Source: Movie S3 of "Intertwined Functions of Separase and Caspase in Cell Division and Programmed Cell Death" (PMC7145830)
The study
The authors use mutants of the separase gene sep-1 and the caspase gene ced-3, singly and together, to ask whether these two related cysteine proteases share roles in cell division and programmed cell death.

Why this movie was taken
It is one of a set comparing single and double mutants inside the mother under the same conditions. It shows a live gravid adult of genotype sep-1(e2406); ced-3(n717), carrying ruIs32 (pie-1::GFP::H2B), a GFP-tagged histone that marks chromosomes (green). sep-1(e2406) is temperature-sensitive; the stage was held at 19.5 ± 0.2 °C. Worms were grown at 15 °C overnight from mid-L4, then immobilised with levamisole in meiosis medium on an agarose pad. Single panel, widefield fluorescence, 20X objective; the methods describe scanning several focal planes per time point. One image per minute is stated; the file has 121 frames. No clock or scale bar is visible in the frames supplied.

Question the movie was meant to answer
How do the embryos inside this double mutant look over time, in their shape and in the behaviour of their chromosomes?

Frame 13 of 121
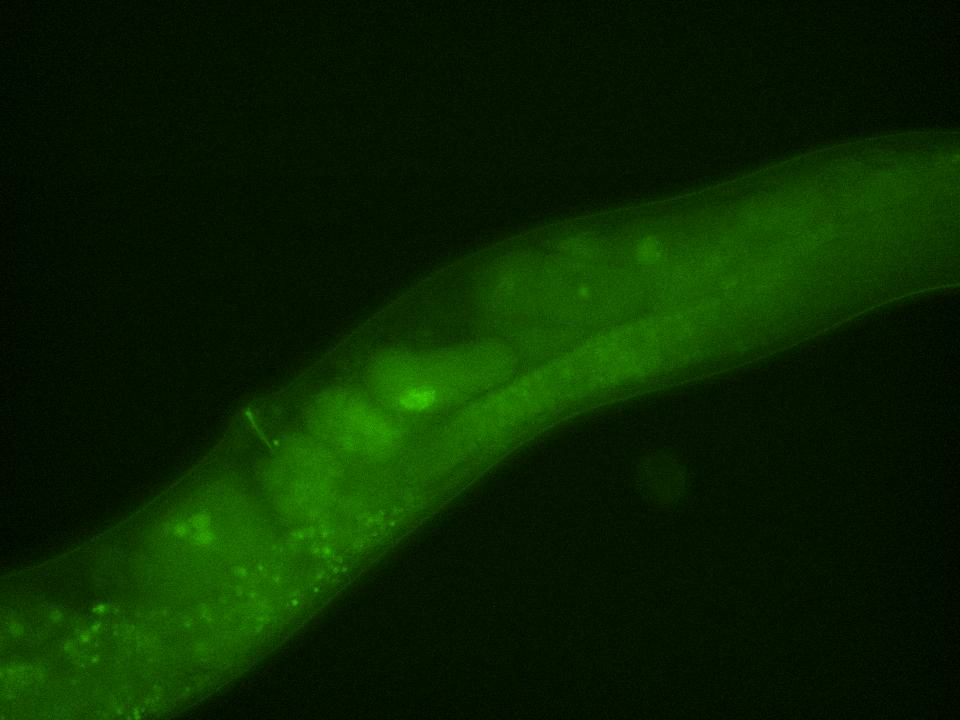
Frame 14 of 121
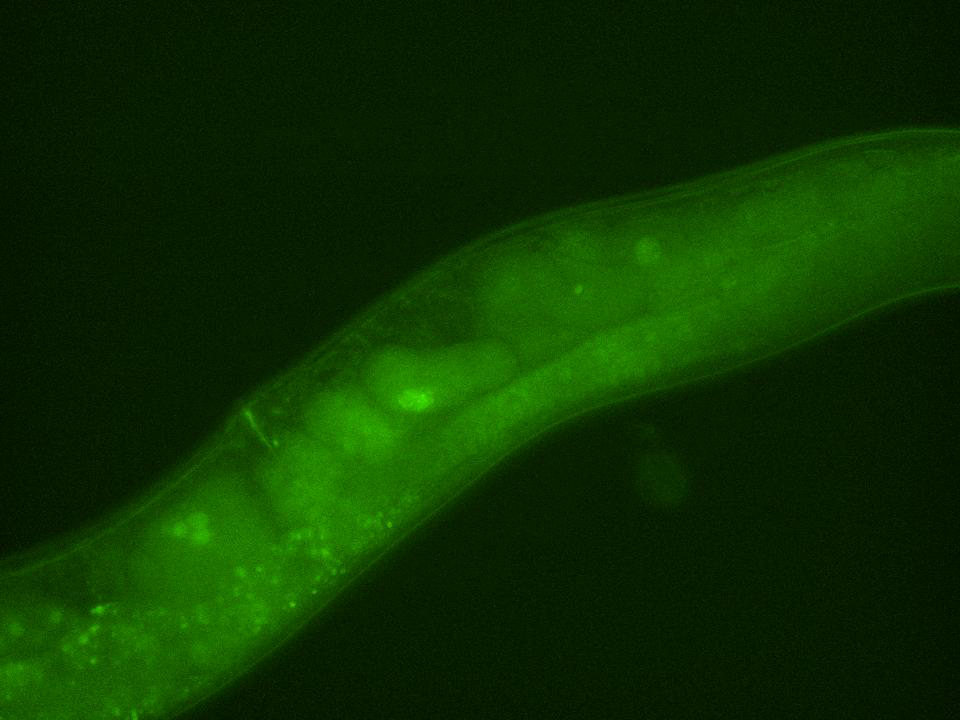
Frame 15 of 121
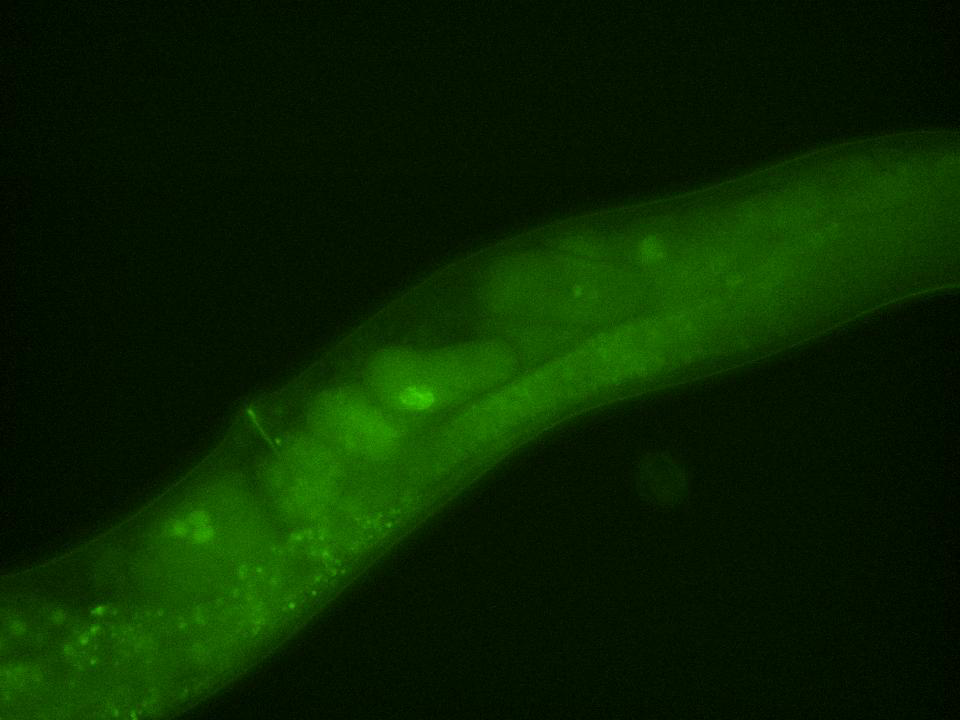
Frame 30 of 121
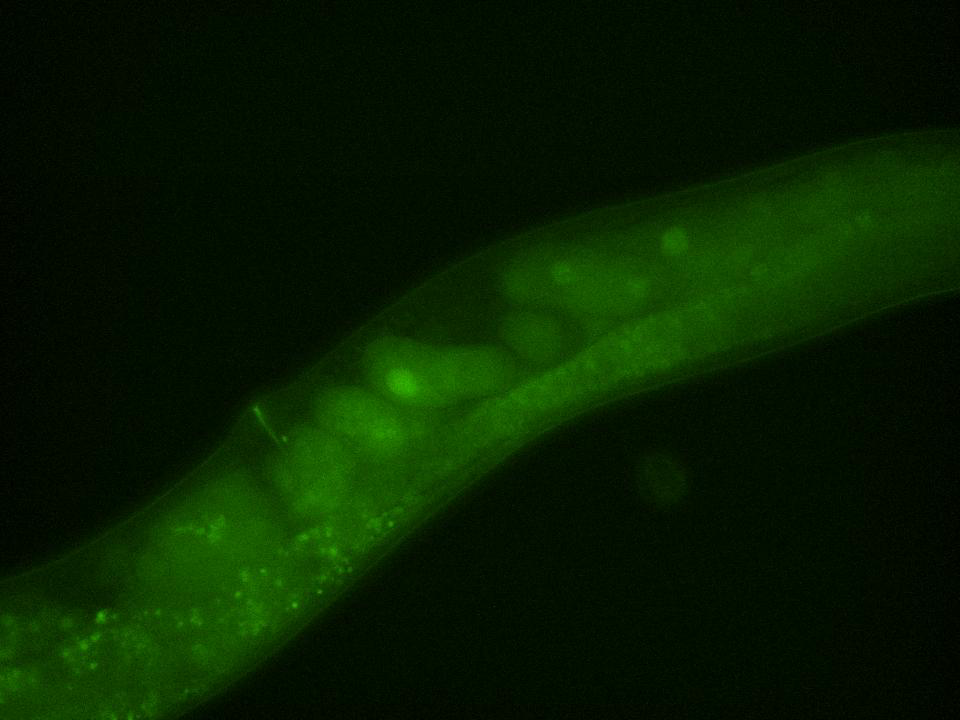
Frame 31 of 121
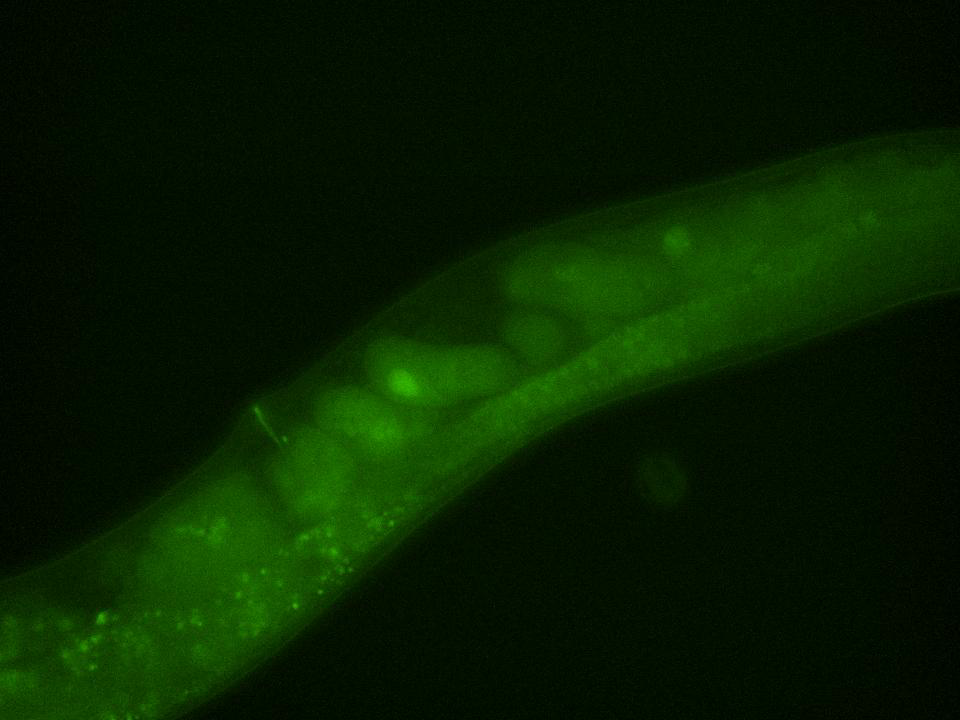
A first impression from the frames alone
Two non-segregating embryos condense and relax chromatin on a similar slow clock, about twice the period of their dividing neighbour. Seen: GFP::H2B in the elongated embryo is coarse at about frames 13-21, 59-69 and 110-117, and smooth in between. The cluster beyond the vulva becomes small and angular at about 25-33, swells into lumps by 45-62, and is thready at 69-76, so its one measurable interval is also about 45 min. The embryo nearest the oocytes separates chromosomes roughly every 20-25 min. Known: the embryonic cell-cycle oscillator can run without chromosome segregation, and unfertilised worm oocytes can replicate DNA without dividing. Inference: failed segregation goes with a slowed but running oscillator in two separate bodies, which suggests a shared cause (more DNA per cytoplasm, a checkpoint delay at each failed mitosis, or an unfertilised-oocyte clock) rather than random damage. Only three and two cycles were seen, so the match could be chance.

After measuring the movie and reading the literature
Undivided embryos keep cycling, one clearly faster
Inside one worm lacking a caspase and part of its separase activity, three of four chromatin masses that never separate cleanly still condense and relax repeatedly, two of them about every 45-54 minutes and the third about every 30, so one slow clock does not fit all of them.

What cannot be tested comes first: one mother, one delivered focal plane, no marker for nuclear envelope, sperm, spindle or DNA content. Cause is therefore open.

The paper shows that embryos short of both separase and the caspase CED-3 often fail to separate their chromosomes. The first reader noticed two such bodies condensing and relaxing chromatin on what looked like the same slow clock, half the pace of a dividing neighbour.

The cycling is there. In the cluster beyond the vulva, swollen lobed nuclei shrink to a quarter of their area by frame 23, swell, shrink again into threads by 71, and swell once more. In the elongated embryo chromatin turns coarse around 16, 66 and 118. The neighbour divides about every 20-24 frames. Texture peaks in the two bodies are each about 50 frames apart, so the reader's match holds as far as it goes: one interval against two.

It does not extend to other failed bodies. Of four undivided masses, three change repeatedly. The third, just below the cluster, condenses at about 48, 78 and 108, every 30 frames, although its last event is seen mainly in texture. The fourth changes only once. Nor do the two matched bodies undergo the same event: the cluster collapses twice, the elongated mass coarsens twice and collapses only at 114-117.

Some results go against my own reading of independent clocks. The fourth mass shrinks at 62-66, close to changes in the elongated mass and cluster and to an exposure jump; partial synchrony or a focus step is possible. Control structures did not follow the elongated mass or cluster over the whole movie, but that moment was not tested separately. The first elongated episode is near noise.

The simplest account is that undivided embryos keep their own cell cycles running. That slower ones are older is a guess from a single apparently young body. Separase-depleted embryos are already known to pass through several mitoses without segregation (PMC3722485), and undivided cells elsewhere lengthen interphase each round (PMC7290841). Unfertilised oocytes, which endoreduplicate, remain possible for the elongated body and cluster.

The three other movies, all non-failing conditions, show no persistent undivided mass in sampled frames, so they cannot test the period. Fig. 3, the text and the supplement mention chromosomes staying central for over 40 minutes but give no embryonic cycles. What is left as new is a rough set of periods in one animal: a new case of known behaviour, and of modest interest.

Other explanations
1. One shared slow period with a common cause (first reader). For: texture peaks about 50 min apart in 2 of 3 cycling masses, with a similar 9 min lag (16/25, 66/75). Against: third mass at 30 min, different kind of event in the two matched bodies; only one cluster interval. 0.2 for the two bodies sharing a cause; 0.05 for all failed bodies.

2. Focus, rotation or exposure. For: one delivered plane, moving masses, exposure jumps, and three masses changing within 62-71. Against: three- to fourfold area loss with visible threads and re-swelling, onset of the elongated episode at 54, control textures uncorrelated. 0.07 for cluster and final elongated collapses; about 0.3 for the first elongated coarsening and the fourth mass.

3. Unfertilised endomitotic oocytes. For: single masses in odd-shaped bodies; such oocytes endoreduplicate. Against: the lower mass looks like pronuclei meeting, and a neighbour divides normally. Not excluded for the elongated body or cluster. 0.2.

4. Checkpoint-lengthened mitosis. For: failed segregation, coarse episodes of about 20 min. Against: the cluster's compact phase is about 5-15 min, so most time is spent swollen. Untested. 0.2 as a contributor.

5. Dying chromatin. Against: reversible re-swelling. 0.05.

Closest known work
Nearest: PMC3722485 (opened in passages). sep-1(RNAi) embryos continue through mitoses I-III and later, duplicating centrosomes despite continued failure of chromosome segregation. Same: cycling without segregation. Different: RNAi of sep-1 alone, filmed embryos, no chromatin period in passages read. Left as new: only the approximate periods and their difference among masses in one sep-1; ced-3 mother.

PMC7290841 (opened): undivided ascidian embryos lengthen interphase each cycle, stated as consistent with C. elegans (its ref. 15, not opened). Different species and nocodazole.

PMC7145830 (source; opened).

PMC3819648 and PMC3378273 (opened): unfertilised oocytes endoreduplicate; no live period in passages read.

PMC4521082 (opened): condensation/decondensation depend on replication.

PMC4171520 and PMC12426773 (opened): separase-type defects; no cycling timing in passages read.

PMC7252397 (opened): spe-11, weak eggshell and multinucleate one-cell embryos.

PMC4309120 (abstract opening only): cycle length against cell size.

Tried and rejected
Autocorrelation: lag 50 (r 0.86) for the elongated mass, but only r 0.18 at lag 52 for the cluster; overall the two textures correlate at -0.23. So a matched rhythm is seen in peak spacing only. Integrated GFP was dropped as a DNA measure because exposure, offset and focus change. Lower-mass values before frame 42 were ignored, as it is not yet in view. An earlier draft called the cluster 'overdue'; from peak or area-minimum timing it is not clearly so, and that argument was downgraded. A round disc in the elongated embryo (frames 1-9, 40-48) looks like a cell or bulge rounding up and was not pursued. Control textures were not compared specifically at 62-66.

